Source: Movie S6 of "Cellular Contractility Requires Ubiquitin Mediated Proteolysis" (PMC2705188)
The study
The authors use time-lapse microscopy of cultured cells to study how microtubules and the RhoA pathway regulate cell contractility, in attached, detached and mitotic cells. Nocodazole is used to depolymerise microtubules.

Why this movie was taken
It tests the role of RhoA in the behaviour of nocodazole-treated cells. NIH3T3 mouse fibroblasts stably expressing mCherry-α-tubulin were transiently transfected with GFP-tagged dominant-negative RhoA (T19N; dnRhoA-GFP) and treated with nocodazole (2 µM in the methods). Three panels show the same field: left, mCherry-α-tubulin in grey; centre, dnRhoA-GFP in grey, which reports which cell expresses the construct; right, merge (tubulin red, dnRhoA-GFP green). An arrow marks the transfected cell; an adjacent cell is untransfected and serves as a comparison. Widefield time-lapse; printed clock in minutes, from 0 to 908 min. The frame interval, scale and exact time of drug addition are not given for this movie.

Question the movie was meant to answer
How do the shape and surface behaviour of the dnRhoA-expressing cell compare with those of its untransfected neighbour over time in nocodazole?

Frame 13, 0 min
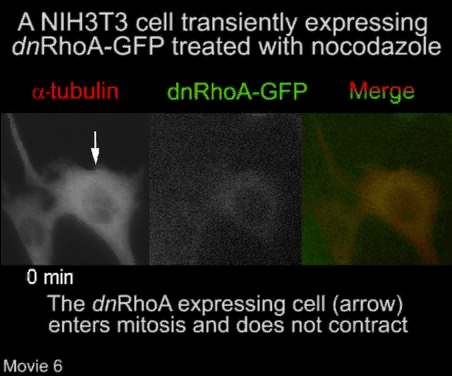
Two attached NIH3T3 fibroblasts are still in interphase and well spread, so this frame gives the baseline before any change in contractility. The arrowed cell reaches out with broad tapering extensions, and its neighbour is also elongated. Each has an intact nucleus, seen as an oval that excludes mCherry-α-tubulin.

A fibroblast holds this shape by balancing adhesion and microtubules against actomyosin tension. In other work, depolymerising microtubules releases the exchange factor GEF-H1, which loads RhoA with GTP; RhoA then acts through ROCK to raise myosin II activity, causing contraction and often blebbing. RhoA T19N binds such exchange factors unproductively, so it should block this route. Nocodazole also prevents spindle assembly, so a cell entering mitosis should arrest there, which adds mitotic rounding as a second shape change to separate from contraction.

Tubulin is diffuse through both cytoplasms with no resolved filaments, which fits depolymerised microtubules, although widefield blur could also hide fine ones and the time of drug addition is unknown. dnRhoA-GFP is weak but detectable in the arrowed cell's cytoplasm, while the neighbour stays near background and serves as the comparison. Neither cell is rounded or visibly blebbing, so any RhoA-driven contraction has yet to show itself.

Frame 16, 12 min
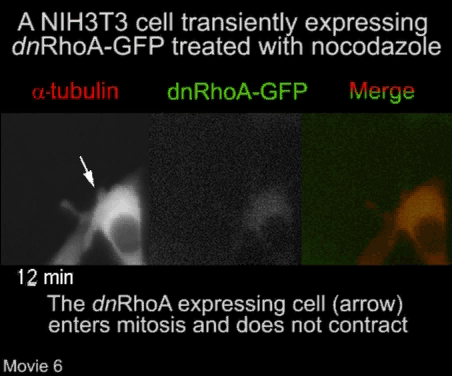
Both cells pull in their spread cytoplasm after about 4 min, while still in interphase. By 8 min the arrowed cell has gathered into a narrower, probably thicker body, so mCherry-α-tubulin is brighter beside the nucleus, and by 12 min it is more compact still. dnRhoA-GFP also looks slightly more concentrated there, which favours thickening over a change specific to tubulin. The nucleus remains a sharply outlined oval excluding tubulin, so this is not mitotic rounding.

The long process beside the cell-cell junction thins by 8 min, then is reduced to a short, knob-ended stub. That fits lost adhesion and elastic recoil, though its owner is unclear.

Some tension therefore persists despite the dominant negative. Incomplete RhoA inhibition at this weak expression, Rho-independent myosin activity, loss of microtubule support or pulling by the neighbour could each explain it. Neither cell shows sustained blebbing, so the two do not yet clearly differ in contractility.

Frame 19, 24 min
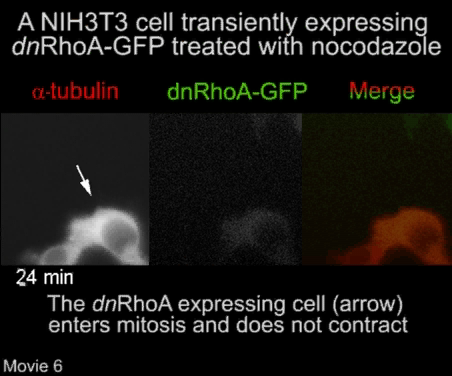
The arrowed cell keeps losing its spread shape and gathers its cytoplasm around the nucleus. The stub beside the junction is nearly gone by 16 min, and the outer tapering extension is gone by 24 min, leaving a rounded margin and a broad side lobe, although a tail below the nucleus is still drawn out. dnRhoA-GFP extends into the lobe, so it probably belongs to this cell. The lobe grows between 20 and 24 min, but nothing shows cycles of expansion and retraction, so it is not evidence of sustained blebbing.

The nucleus still excludes mCherry-α-tubulin, so its envelope is probably intact. Residual contractility, weakened adhesion and loss of microtubule support all remain possible.

The neighbour shortens too. Its nucleus lay within view at 0 and 4 min and passed to the edge at 8 min; by 24 min a tubulin-poor oval of about that size, with a bright rim, has been drawn back toward the junction. This is most likely the nucleus travelling with the retracting cell body rather than a bleb. The untransfected cell is therefore pulling in at the same time as the transfected one, so the dominant negative has not yet separated them.

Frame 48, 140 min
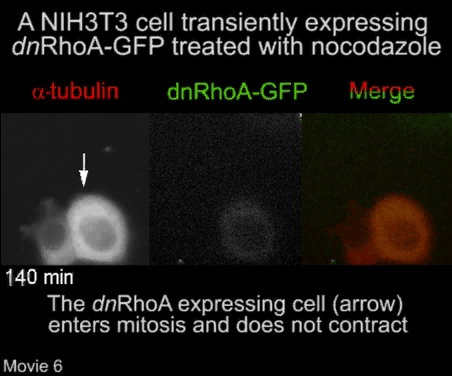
The dnRhoA-expressing cell finishes rounding by 44 min, then holds a compact, mostly smooth shape without further collapse. Its nucleus still excludes mCherry-α-tubulin and dnRhoA-GFP at 140 min, so this is interphase rounding and not mitotic entry. In breast cancer cells, nocodazole rounds many cells within 30 min, and RhoA activation depends on GEF-H1 and its scaffold BNIP-2 (PMC7399486). Rounding despite T19N therefore suggests incomplete inhibition, lost adhesion or both.

From 44 min the cell's outline then grows steadily, about 1.4-fold between 48 and 140 min, as its tubulin signal dims. Area multiplied by brightness does not fall, so slight flattening explains the dimming better than bleaching. A smooth margin and easing tension fit reduced RhoA-ROCK signalling.

The untransfected neighbour is compact around its nucleus by about 32 min, and from 48 min it puts out small projections on its free side. They change size and position between successive 4 min samples through 140 min, when they are prominent. Such turnover fits recurrent cortical contraction with blebbing, though small protrusions could look similar. The two cells, alike during retraction, now begin to differ in surface activity.

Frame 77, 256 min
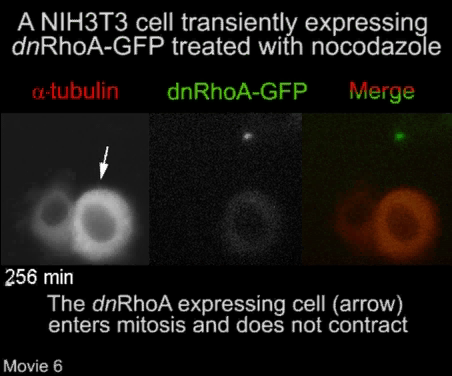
The two cells now differ clearly in surface activity, while both remain in interphase. The untransfected neighbour remodels its cortex throughout the interval. Its free side throws out a tuft at 144-148 min, is nearly smooth at 152-156 min, swells beside the nucleus at 164-168 min, extends at 172 min, is nearly smooth again at 180 min and has new projections by 184 min. From then on they appear at changing sites in almost every sample, as the body stretches toward and away from the junction. Several cycles are therefore visible, and each projection is usually replaced within one or two 4 min steps. Blebs in other cells expand within about half a minute and retract over 1-2 min (PMC4632591), so this fits RhoA-ROCK-driven cortical contraction with blebbing, although single blebs would be undersampled and brief ruffles remain possible.

The dnRhoA-expressing cell stays broadly round, with only slight changes in its margin and no comparable collapse or repeated projections. That supports reduced RhoA signalling, although it is one cell and weakly expressing. Its nucleus still excludes mCherry-α-tubulin, so this quiet, rounded state is not yet visibly mitotic.

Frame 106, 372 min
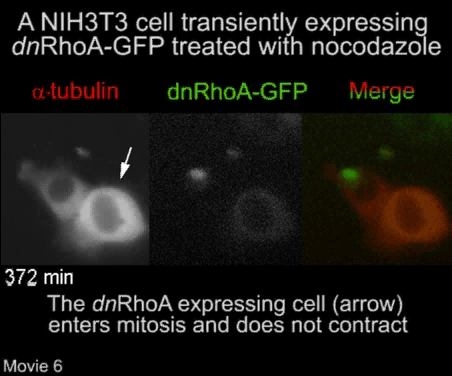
The untransfected neighbour's contractile activity grows stronger, while the dnRhoA-expressing cell changes shape slowly and stays full-bodied. From 260 min the neighbour sends out longer, often knob-ended projections, sometimes two at once, as at 264 and 312 min. They point away from the junction at 280 and 292-296 min, arise elsewhere at 300-308 min, draw the whole cell out at 324 and 336 min, and give way to a broad swelling at 364 min and a new knobbed extension at 372 min. Because size and site differ from one 4 min sample to the next, this is not one persistent protrusion or adhesive tail. Repeated squeezing of cytoplasm by a contracting cortex explains it better, with the junction acting as the anchor about which the body swings.

The dnRhoA-expressing cell becomes gradually asymmetric after about 312 min, and by 372 min its cytoplasm tapers to a blunt point away from the neighbour. Partial re-spreading under low Rho tension probably explains this, though pulling through the junction could contribute. Its nucleus still excludes mCherry-α-tubulin, so the mitosis announced in the caption has not visibly begun.

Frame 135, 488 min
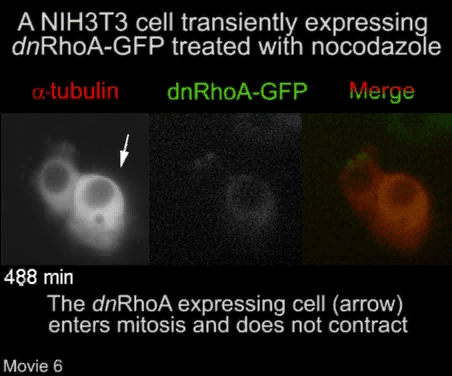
The untransfected neighbour keeps reorganising its cortex, while the dnRhoA-expressing cell changes shape more slowly and still does not collapse. The neighbour puts out projections from different parts of its free side in nearly every sample: near its base at 384-388 min, on two sides at 392 min, as a broad outgrowth at 420-424 min, two at once at 448 min, and only a faint tuft at 488 min. The shifting sites fit recurrent cortical contraction with blebbing, although short-lived protrusions remain possible.

The dnRhoA-expressing cell's taper eases by 392 min but recurs at 408 and 456 min, so its re-spreading is intermittent. From about 448 min its cytoplasm extends into a broad lobe, leaving the nucleus near the opposite margin.

A notch in its nuclear outline is still continuous with the nucleus at 412 min, and by 420-428 min it has given way to a small, round, separate tubulin-poor body. This could be a budded nuclear fragment or a vacuole that had overlapped the nucleus; no DNA marker decides. The main nucleus still excludes tubulin, so mitotic entry is not yet visible.

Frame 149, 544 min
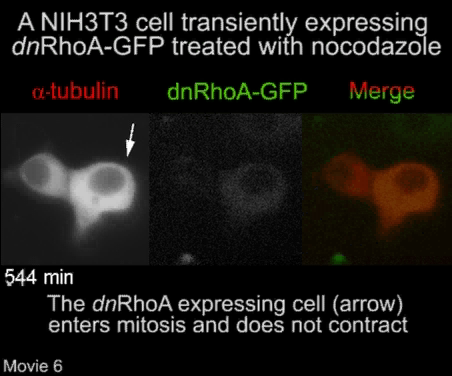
The dnRhoA-expressing cell remodels locally rather than contracting as a whole. Its broad lobe is still rounded at 524 min, but within 12 min it narrows to a tapered process with a concave margin, and by 544 min it is thinner still. The process probably remains attached at its tip while the surrounding edge withdraws. In other cells, blocking RhoA-ROCK slows tail retraction, which fits, but the concave edge suggests some residual tension, and this change is faster than the earlier ones. A faint patch at its outer margin at 508 min lasts for about one sample and resembles unattached material beyond the same edge at 484 min, so it is weak evidence for cortical activity.

The untransfected neighbour stays more restless, with projections shifting around its free side at nearly every sample as its body stretches and shortens about the junction. This supports recurrent cortical activity, though blebs and protrusions remain unresolved.

The arrowed cell's nucleus flattens slightly but still excludes mCherry-α-tubulin, so mitotic entry is not yet visible. The small tubulin-poor body persists, fainter by 544 min.

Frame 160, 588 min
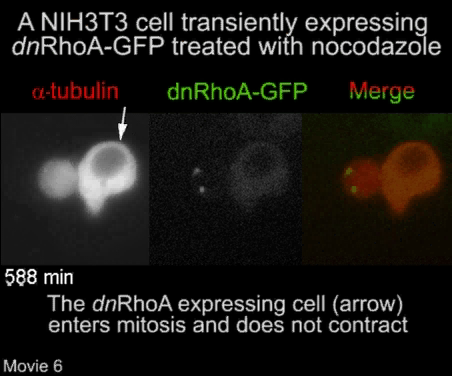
The untransfected neighbour appears to enter mitosis first. By 560 min it has withdrawn its extension and rounded up around a still-distinct nucleus. By 568 min it is a smooth sphere in which mCherry-α-tubulin fills the former nuclear space, and it stays that way to 588 min. This order fits mitotic rounding followed by nuclear envelope breakdown, although a nucleus moving out of focus could partly mimic it. Its restless surface has calmed, so the two cells are now in different cell-cycle states and are no longer a like-for-like comparison of contractility.

Two bright puncta become distinct in the neighbour's GFP channel as it rounds. They have no tubulin counterparts, so calling them spindle poles is unwarranted; autofluorescent vesicles or adherent particles are possible.

The dnRhoA-expressing cell keeps an intact, tubulin-excluding nucleus. Its process broadens, then becomes a blunt lobe by 568 min that narrows and shortens by 588 min. My suggestion of slow tail retraction through a persistent tip attachment is therefore weaker, and some residual tension remains likely.

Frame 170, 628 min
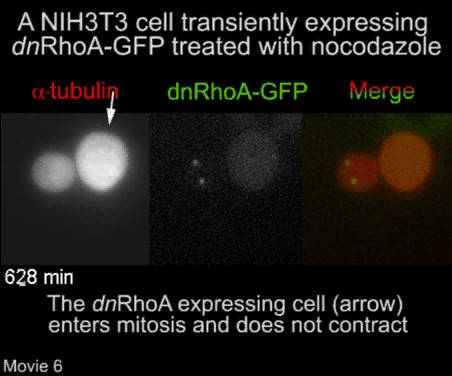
The dnRhoA-expressing cell now enters mitosis. Its lobe shortens and broadens into the body while the nucleus still excludes tubulin and dnRhoA-GFP at 616 min. By 620 min both proteins fill the nuclear space, so the envelope has probably broken down within about 4 min; loss of exclusion in both channels argues for mixing over refocusing. The remaining taper is nearly gone by 628 min, so rounding begins before breakdown and finishes after it.

In other cells, mitotic rounding uses Ect2-activated RhoA, which T19N should impair. Rounding here could reflect incomplete inhibition, or weak adhesion in a cell already largely rounded.

The untransfected neighbour stays smooth and evenly filled, about an hour after it lost its nuclear outline, which strengthens my mitotic reading. Both cells are now apparently mitotic, restoring a better-matched comparison, and neither blebs or collapses visibly. The small tubulin-poor body seems faintly present at 620 min, leaning toward a vacuole, but is not distinguishable by 628 min.

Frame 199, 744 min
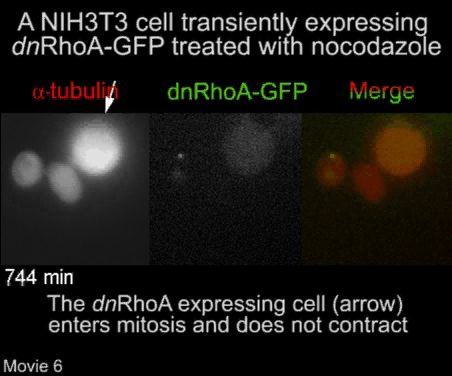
The untransfected neighbour now contracts across its whole body while still mitotic, and the dnRhoA-expressing cell does not. After nearly two hours as a smooth sphere, the neighbour becomes oval by about 668-676 min and clearly elongated by 680 min, has a waist by 692 min and is narrowly pinched by 704 min. By 724 min it forms two lobes joined at most by a thin neck, still unmerged at 744 min. No nucleus has reappeared in either lobe, although the outer one has mottled, tubulin-poor areas that may be chromatin.

This resembles cleavage, but nocodazole should leave no spindle to place a furrow. Another nocodazole-treated NIH3T3 cell in this study rounds for mitosis, deforms within about an hour and then pinches into lobes and beads for hours. Ectopic contraction of the arrested cell's cortex is therefore the likelier reading, probably driven by RhoA and myosin II without microtubules to restrain it. True cytokinesis is unproven without a DNA marker.

The dnRhoA-expressing cell completes rounding by 648 min and stays a smooth sphere, as expected if T19N blocks this contraction. At 744 min it is about 124 min past envelope breakdown, only just beyond the mitotic age at which its neighbour began to elongate, so delay is not excluded.

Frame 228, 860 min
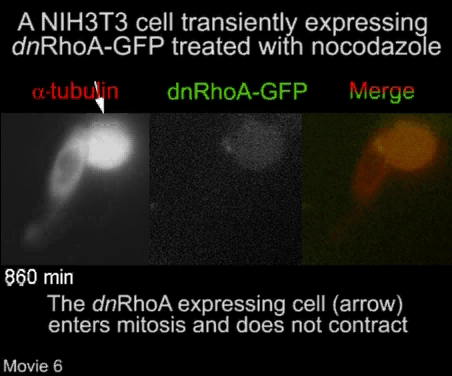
The untransfected neighbour ends a long bout of mitotic contraction and returns to interphase without dividing, while the dnRhoA-expressing cell never contracts. From 764 to 808 min its inner lobe buckles into knobs and threads, and the outer lobe is distorted too from about 796 min. The lobes then draw together: the inner part is gathered into one mass by 812 min, abuts the outer one at 816 min, and by 820 min there is one compact body with a tubulin-poor oval on its outer side. The nucleus is unmistakable by 840 min, and by 860 min the cell has elongated around it and extends a long, knob-ended process. The constriction was reversible, so it was not completed cytokinesis, although loss of a small fragment is not excluded.

A regained nucleus without division fits mitotic slippage. The contraction began about 140 min before any nucleus was visible, so it was not simply a product of finishing mitosis; it ran through the arrest, as in other nocodazole-treated NIH3T3 cells of this study. A gradual fall in Cdk1 activity could still contribute, but nothing here reports it.

The dnRhoA-expressing cell remains smooth and evenly filled about 240 min after envelope breakdown, more than twice the age at which its neighbour began contracting. That strengthens the case for blocked contraction over mere delay.

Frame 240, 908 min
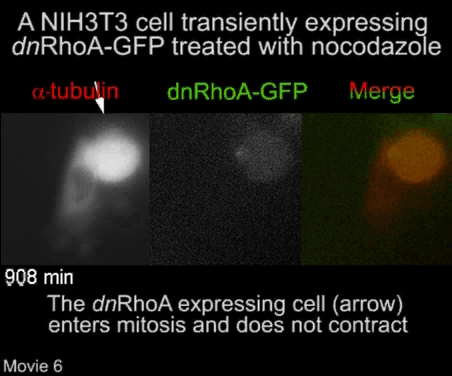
The untransfected neighbour has settled back into interphase and stays restless, while the dnRhoA-expressing cell remains a quiet mitotic sphere to the end. The neighbour withdraws its long process by 868 min, then sends faint, thin extensions from changing sites. A knob-tipped one appears at 884 min, a broad skirt at 900 min, and short, faint projections at 908 min. Its nucleus keeps excluding mCherry-α-tubulin throughout, which supports mitotic slippage. The dimmer, broader margin probably reflects partial re-spreading against renewed RhoA-driven tension, as microtubules are presumably still lost, though blebs and protrusions remain unresolved.

The dnRhoA-expressing cell is round in both channels and evenly filled about 288 min after envelope breakdown, shifting slightly with no collapse or sustained projections. Its neighbour spent about 250 min in mitosis and contracted for the second half of it, so this cell has passed through a comparable period without contracting. This fits RhoA being needed for contraction during mitotic arrest. It remains one weakly expressing cell, and because it never visibly leaves mitosis, its behaviour during exit is unknown.

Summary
Nocodazole removes microtubules, which in other cells frees GEF-H1 to activate RhoA (PMC7399486), and through it ROCK and myosin II; it also blocks spindle assembly, so cells arrest in mitosis. RhoA T19N should block the contractile branch only. Here both fibroblasts began spread (0 min), started to retract between 4 and 8 min and were rounded by about 32-44 min, so the dominant negative did not prevent early shape loss.

In interphase, the dnRhoA-expressing cell then flattened slightly and stayed full-bodied, with intermittent lobes and tapers. Its untransfected neighbour put out and withdrew projections from 48 to about 544 min, at sites and sizes that changed from one 4 min sample to the next. The neighbour apparently entered mitosis by 568 min, as mCherry-α-tubulin filled its nuclear space, and the dnRhoA cell followed at 620 min. The neighbour elongated by 680 min, formed two lobes by 724 min, buckled from 764 to 808 min, and was one body with a nucleus by 820-840 min, probably after mitotic slippage. The dnRhoA cell remained a smooth mitotic sphere to 908 min.

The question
The dnRhoA cell was much less active than its neighbour in both phases. In interphase it kept a fuller, mostly smooth outline, although it retracted early and its lobe narrowed at 528-588 min, while the neighbour's free side was remodelled in nearly every sample. In mitosis it stayed spherical from 648 to 908 min, whereas the neighbour was smooth only for nearly two hours before it constricted and buckled. That contraction began about 140 min before a nucleus reappeared, and another nocodazole-treated NIH3T3 cell in this study contracts for hours within mitosis, so it does not require mitotic exit. The dnRhoA cell's 288 quiet minutes in mitosis therefore support a need for RhoA. They do not prove it: these are two cells, expression is weak, there is no GFP-only control, and blebs are not fully separable from protrusions.

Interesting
1. The dnRhoA cell stayed in apparent mitosis for at least 288 min, whereas the neighbour regained a nucleus within about 250-270 min. RhoA inhibition might delay slippage, or cells may simply vary. Confidence is low. Test: time many cells with a histone marker and cyclin B reporter, comparing T19N with GFP alone.

2. The neighbour's constriction looked like cleavage but reversed. It is probably ectopic contraction of a mitotic cortex no longer restrained by microtubules; a partial fall in Cdk1 activity might also contribute, since in this study proteasome inhibition eventually stopped such contractions in a cell that stayed mitotic. Reversal is fairly certain, the mechanism is not. Test: image myosin II, anillin and active RhoA with DNA and a cyclin B reporter, and inhibit ROCK or Ect2.

3. A small tubulin-poor body separated beside the dnRhoA cell's nucleus by 420-428 min and was indistinguishable by 628 min, after envelope breakdown. It could be a nuclear fragment or a vacuole. Its presence is clear, its identity uncertain. Test: label DNA, lamin and endosomal membranes, and score its frequency with and without T19N.

